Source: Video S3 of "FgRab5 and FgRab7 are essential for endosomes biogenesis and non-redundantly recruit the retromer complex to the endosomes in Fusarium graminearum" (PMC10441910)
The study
The authors ask how Rab GTPases, small proteins that regulate membrane traffic, relate to the retromer complex in the wheat pathogen Fusarium graminearum. Retromer sorts cargo proteins from endosomes to the trans-Golgi network. They image GFP-tagged retromer subunits in live hyphae of the wild type (PH-1) and of strains each lacking one Rab gene.

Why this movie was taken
It belongs to a set of eight time-lapse movies covering two retromer subunits (FgVps17 and FgVps35) in the wild type and three Rab deletion mutants. This one shows the ΔFgrab5A deletion mutant expressing FgVps17-GFP, a sorting nexin subunit of retromer (green). It is a single panel, one colour, from live laser confocal imaging; the methods say images are single focal planes unless noted. No other marker is shown. There are 58 frames; the frame interval and total duration are not stated and no clock is printed. Scale bar 10 µm.

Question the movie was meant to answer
How is FgVps17-GFP distributed in a living hypha without FgRab5A, and how does the signal behave over time?

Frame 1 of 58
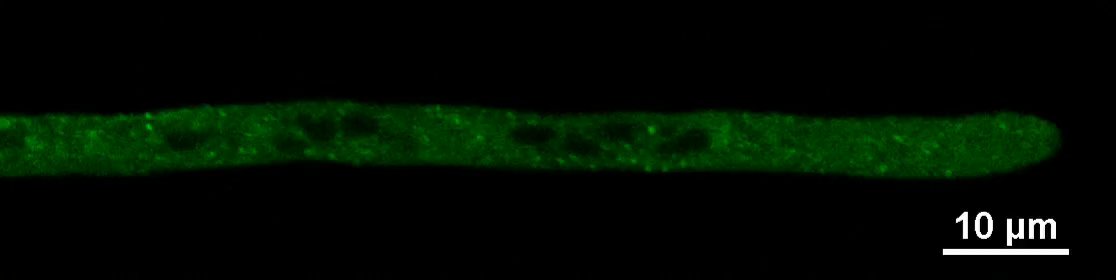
This is the tip cell of a *Fusarium graminearum* hypha, which grows at its rounded apex and depends on membrane traffic to supply and recycle material there. FgVps17 is a sorting nexin. In yeast, Vps17 pairs with Vps5, binds PI3P and curved endosomal membrane, and works with the Vps26-Vps29-Vps35 cargo trimer to return receptors to the trans-Golgi network. In yeast and animal cells, Rab5 marks early endosomes and helps the kinase Vps34 make PI3P, so losing FgRab5A could leave FgVps17 with less membrane to hold onto. A second Rab5 might partly compensate. The movie tests whether FgVps17-GFP still gathers on endosomes and whether those endosomes move.

At the start, FgVps17 is split between two pools. Much of it fills the cytoplasm as a haze reaching the apex, which suggests a large soluble fraction, although unresolved small vesicles or background fluorescence could add to it. The rest sits on many small puncta, probably endosomes, scattered along the hypha and often near the cortex, so membrane recruitment does not seem to be abolished. Oval compartments a few micrometres long exclude the protein; they begin about 30 µm behind the apex and are probably vacuoles or nuclei. One frame cannot show movement, and judging whether the haze is abnormal requires the wild-type movie.

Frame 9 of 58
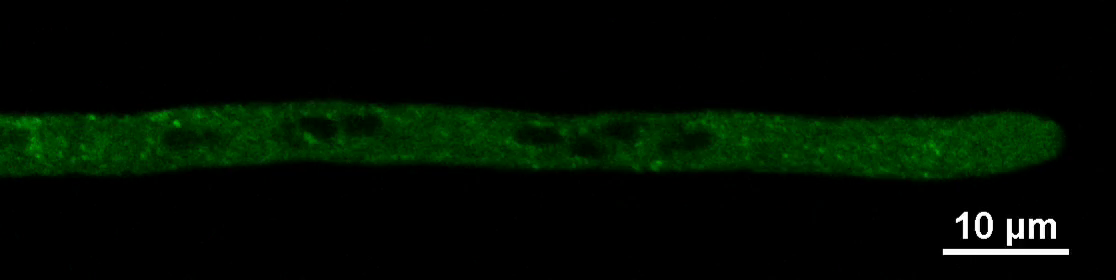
FgVps17 stays divided between cytoplasm and puncta, and the puncta prove dynamic: most of the bright spots seen at the start cannot be matched to spots here. Others linger. A cluster about 10 µm behind the apex and a short streak wedged between two excluded compartments each keep their place over several frames, and a cortical spot farther back shifts by only about a micrometre. I see no sustained run toward or away from the tip. Rapid motor-driven transport between frames, spots leaving the focal plane, or FgVps17 binding and releasing membrane could all explain the turnover.

The excluded compartments shift by no more than about 0.3 µm, most clearly the one nearest the tip, which moves tipward. Bulk cytoplasmic movement is therefore too small to rearrange the puncta this much. The second compartment from the rear gains a second lobe, which fits a pliable vacuole, though a separate compartment sliding into focus would look the same. The haze persists, and the apical few micrometres still carry few distinct puncta. The apex advances about 0.2-0.3 µm, so the cell is growing.

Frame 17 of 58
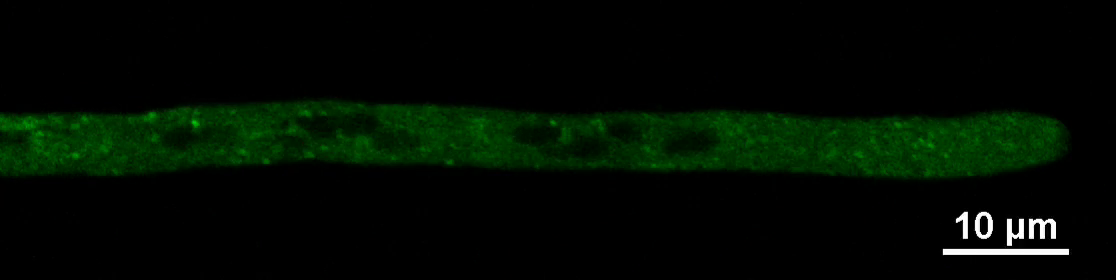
FgVps17 is again partly on long-lived structures, not just fleeting ones. From about midway through the interval, a bright punctum stays against the second compartment from the rear, and another stays on the rim of one nearer the tip. Both shift only about a micrometre. A third, about 16 µm behind the apex and away from any compartment, stays nearly in place from frame 11. If the compartments are vacuoles, the first two could be late endosomes docked there, or endosomes corralled by crowding; no vacuole or endosome marker decides it, and the third shows that lingering does not require a compartment. Farther back, a broad FgVps17 patch lasts several frames beside a compartment and then breaks up, as a separating endosome cluster or a focus change would do.

The compartments change outline: some lobes fade and merge. That favours pliable vacuoles, with focal drift still possible.

The apex has gained about 0.35 µm, and the compartment nearest it has moved forward by a similar amount while those farther back have hardly moved. The cell is growing, and the cytoplasm behind the tip appears to be coming with it. The FgVps17 haze persists, with no net shift between cytoplasm and membrane.

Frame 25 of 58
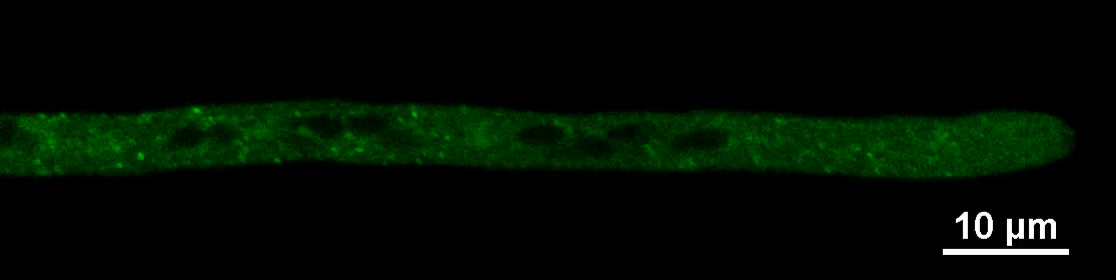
The cell interior moves forward with the growing tip. The apex advances about 0.4 µm, and the FgVps17-excluding compartments all shift tipward by roughly 0.4-0.7 µm, including those far behind the apex. At the rear of the view, the dark main body of another compartment is carried in behind its fainter tipward part. The walls keep their place, so this is movement inside the cell: cytoplasm drawn forward as the tip extends, or organelles pulled along the cytoskeleton.

The retromer-bearing puncta keep a mixed behaviour: FgVps17 stays on a few persistent structures while most spots turn over from frame to frame. The punctum on the rim of the more tipward compartment lasts the whole interval, drifting only a few tenths of a micrometre tipward with its compartment and dimming near the end. The one about 16 µm behind the apex also lasts and drifts about 1 µm tipward, a slow steady shift rather than a fast run. A pair beside another compartment holds for a couple of frames before one spot is lost, through endosome departure, FgVps17 release or loss of focus.

Around the tipward end of the rearmost compartment, FgVps17 forms a diffuse collar that persists while its outline changes, perhaps unresolved clustered endosomes. The compartment ahead regains its second lobe, which fits either a pliable vacuole or movement through focus. The cytoplasmic haze persists.

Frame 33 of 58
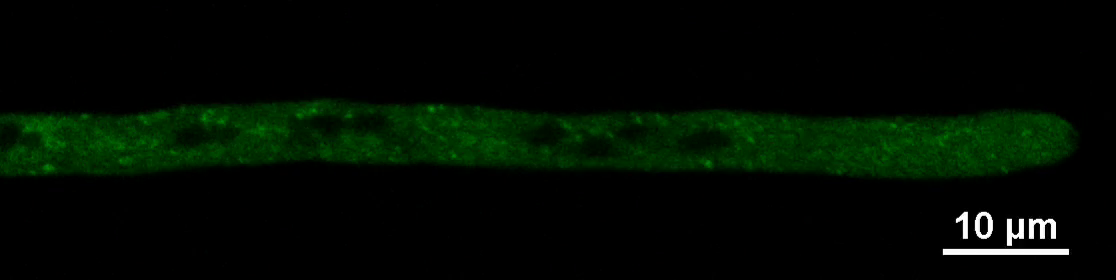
FgVps17 keeps a zone of enrichment around the rearmost compartment as that compartment moves farther into view. A fainter lobe on its tipward side stands out early in the interval and remains. It is probably the part seen earlier, now distinct because the darker main body has come in behind it, although a newly formed lobe is possible. The diffuse FgVps17 collar reorganises around it, with one patch on its flank and another at its tipward end. A collar that follows the boundary suggests endosomes clustered around the compartment, or FgVps17 on its membrane if it is a vacuole. Cytoplasm squeezed between compartments remains possible. Farther tipward, another compartment transiently shows an extra lobe that fades.

The compartments drift another 0.2-0.5 µm tipward while the apex gains about 0.25 µm, so the interior still moves forward with the tip. Two FgVps17 puncta share this drift: the one on the compartment rim stays clear until about frame 29 before fading, and the one about 16 µm behind the apex is followed to about frame 31. Near the rearmost compartment, a bright cortical FgVps17 spot appears late and shifts about 0.8 µm rearward in a step, against the drift, so not every spot is simply carried along. I still see no sustained fast run. The loose cluster about 10 µm behind the apex recurs, most other puncta turn over, and the cytoplasmic pool shows no net change.

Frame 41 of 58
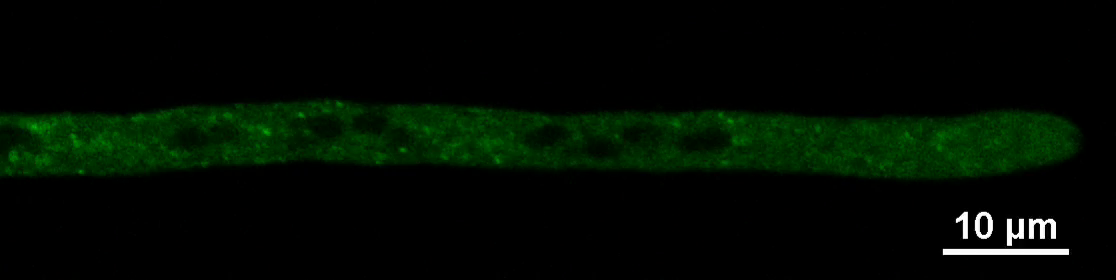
FgVps17 again redistributes along the edge of the rearmost compartment. The collar condenses to a bright focus at the tipward end around frame 38, then to a broader bright patch along the flank by frame 41. The compartment's fainter tipward lobe becomes less distinct and joins the main body as a shoulder, though it does not disappear. Endosomes gathering beside a pliable vacuole would fit both changes, but focus drift could mimic them. A third lobe also becomes distinct in the group two compartments ahead.

FgVps17 structures are more traceable late in the interval. A bright punctum stays just tipward of the second compartment for several frames, so endosomes can also linger in cytoplasm between compartments. Another, beside the emerging third lobe, shifts about 1 µm tipward from frame 37 and then settles against it. Near the rearmost compartment, a paired spot edges about half a micrometre rearward while a cortical spot shifts a similar distance tipward. These opposite small steps fit confined or diffusive motion better than flow, but faster transport between frames could be missed.

The apex gains 0.2-0.3 µm while the compartments nearest it hardly advance, so their forward movement is uneven. The cytoplasmic FgVps17 pool persists.

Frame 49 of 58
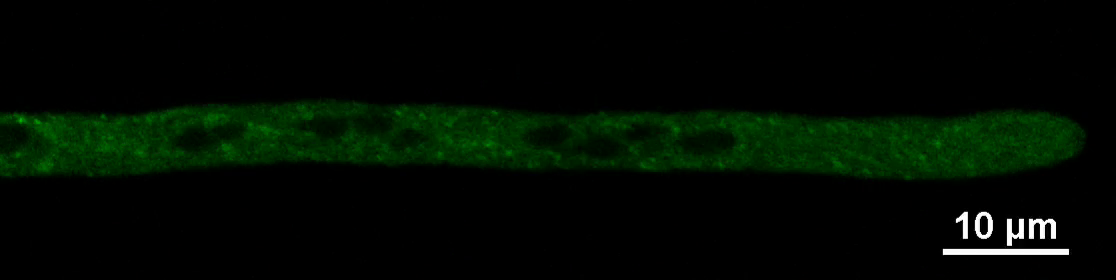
FgVps17 beside the rearmost compartment is brightest early in this interval and then softens. The flank focus peaks around frames 42-43, loosens into a diffuse wedge by about frame 46, and the wedge stays through frame 48. Small spots then line the adjoining cortex, and in frame 49 the wedge is thinner. Clustered endosomes spreading apart would explain this, as would FgVps17 leaving the membrane or a focus shift. On the opposite cortex, a spot seen around frames 46-48 stays almost in place and is gone by frame 49, another short stay without a run. The punctum tipward of the second compartment is followed to about frame 44 and then lost. The one beside the third lobe lasts to about frame 48, drifting only about half a micrometre tipward.

The second compartment's two lobes join into one elongated outline, then partly separate again; ahead of it, the third lobe fades and returns. Such reversals fit linked, pliable vacuole lobes, but they also strengthen the case for movement through the focal plane, so an apparent joining need not be fusion.

The apex gains about 0.3-0.4 µm and the tipward compartment advances about as far. The FgVps17 haze still reaches the apex.

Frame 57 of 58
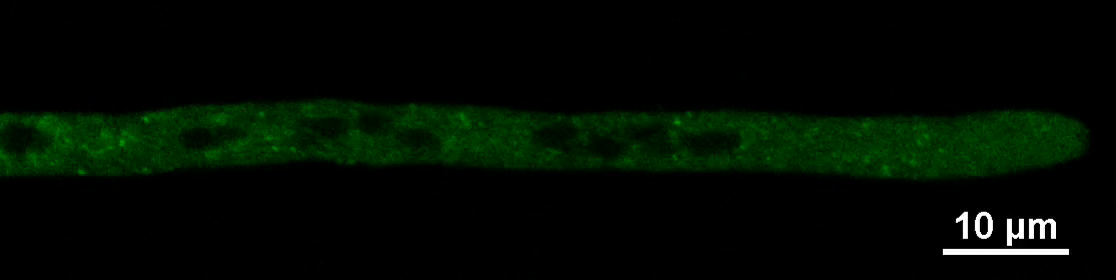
FgVps17 enrichment stays at the rearmost compartment: the thinning in frame 49 lasts about one frame. A diffuse wedge is back on the tipward flank by frame 50, strengthens until frames 53-54 and then softens again without vanishing. Unresolved endosomes loosely held beside a vacuole would explain these swings, although varying FgVps17 binding or refocusing could also do so. A distinct punctum on that compartment's opposite rim and two cortical spots stay nearly in place through frames 53-54, but none is clear by frame 56. Farther tipward, a punctum between two compartments persists across frames 56-57. These short stays again suggest confined endosomes, with no sustained fast run visible.

The third lobe in the group two compartments ahead of the rearmost fades, then returns larger, which fits a changing vacuole or a shift in focus.

The apex gains about 0.3 µm, the compartments move tipward with it by a similar amount or a little more, and the haze persists. Without FgRab5A, FgVps17 therefore still forms puncta throughout the movie, so FgRab5A is not absolutely required for apparent membrane recruitment. Whether recruitment or motility is reduced needs the wild-type comparison.

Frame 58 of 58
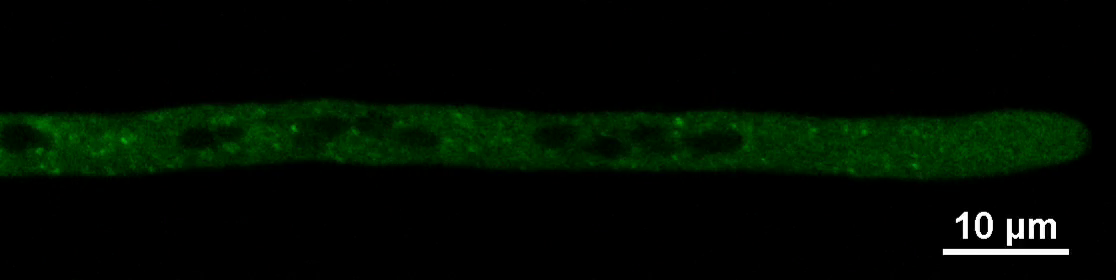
FgVps17 shows both of its behaviours within this single frame step. Just tipward of the second compartment, one punctum stays almost in place but softens, while a bright neighbour disappears and another spot appears about 1.5 µm away across the hypha. That could be one endosome hopping between frames or two unrelated ones, and a pair of frames cannot tell them apart. The diffuse FgVps17 patches on both flanks of that compartment remain and shift slightly, which fits loosely clustered endosomes held near a probable vacuole. A cortical spot beside the tipward group of compartments also stays put.

The compartments keep their stations, the apex does not measurably advance, and the haze still reaches it. The movie therefore ends as it began: without FgRab5A, FgVps17 is shared between a cytoplasmic pool and short-lived or confined puncta. Whether that balance or mobility is abnormal remains a question for the wild-type movie.

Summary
FgVps17 is a retromer sorting nexin thought to bind PI3P on endosomes, where cargo leaves for the trans-Golgi network. Rab5 promotes PI3P formation in yeast and animal cells. In this ΔFgrab5A tip cell, FgVps17-GFP stays split between a cytoplasmic haze and many puncta, probably endosomes, from frame 1 to 58. Most bright spots cannot be matched over several frames. A minority persist: one on a compartment rim (clear in frames 14-29) drifts about 1.2 µm tipward, and one about 16 µm behind the apex (frames 11-31) drifts about 1.6 µm. FgVps17 stays enriched around the rearmost FgVps17-excluding compartment, in a collar or patch that brightens (peak near frame 42), softens and brightens again (near 53).

The apex advances steadily by about 2.2 µm, and the compartments move forward with it: about 2.3 µm nearest the tip, 1.8 µm across the tipward group, 1.1-1.5 µm in the group behind, and 0.8-1 µm farther back. The bends in the lateral wall stay put. No clock is printed. The wild-type and ΔFgrab5B companion movies, also 58 frames, run at about 1 s per frame; if this one does too, the tip grows roughly 2 µm per minute.

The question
Partly answered. Without FgRab5A, FgVps17-GFP occupies both cytoplasm and scattered puncta throughout (frames 1, 17, 33, 49, 58), so FgRab5A is not absolutely required for its apparent recruitment to membranes. Bright puncta are nevertheless sparser than in the wild-type companion movie: about 4 per 100 µm² of hypha against about 20, counted at the same contrast to the haze. The ΔFgrab5B companion has fewer still, about 0.4. This suggests that FgRab5A supports recruitment but matters less than FgRab5B. It rests on one hypha per strain with unknown expression and display settings, so it is an indication, not a measurement of the defect. Over time, short-lived puncta coexist with confined ones and a few that drift slowly with the cell interior. I saw no sustained fast run, but the frame interval and single focal plane could hide fast transport, so reduced motility cannot be claimed. The overall signal falls by about 16%, probably from bleaching, while the contrast of puncta against haze holds. Without an endosome marker, the puncta's identity is inferred.

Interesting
1. The tipward compartments stay about 28 µm behind the advancing apex, and the advance is smaller farther back. They may be vacuoles or nuclei carried in forward-moving cytoplasm or pulled on the cytoskeleton. The displacement is fairly certain, its cause is not. Label vacuoles (CMAC) and nuclei (histone-mCherry), then disrupt microtubules or actin.

2. FgVps17 stays concentrated beside the rearmost compartment while its brightness there fluctuates. Late endosomes may cluster or dock at a vacuole, or FgVps17 may cycle on its membrane. In the rice blast fungus, the retromer subunit MoVps35 associates with Rab7 on late endosomal and vacuolar membranes (PMC7814966). I am moderately sure of the enrichment and unsure of its cause, since focus can mimic the changes. Two-colour z-stacks with FgRab7 and a vacuole marker, plus FRAP, would separate these.

3. The apical few micrometres contain haze but few distinct puncta. The wild-type companion hypha is also poorer in puncta near its tip than farther back, so the gradient itself probably does not depend on FgRab5A. Retromer endosomes may be excluded there, or be too small or fast to resolve. Compare tip profiles in wild type, mutant and complemented strains, using faster imaging and FM4-64.

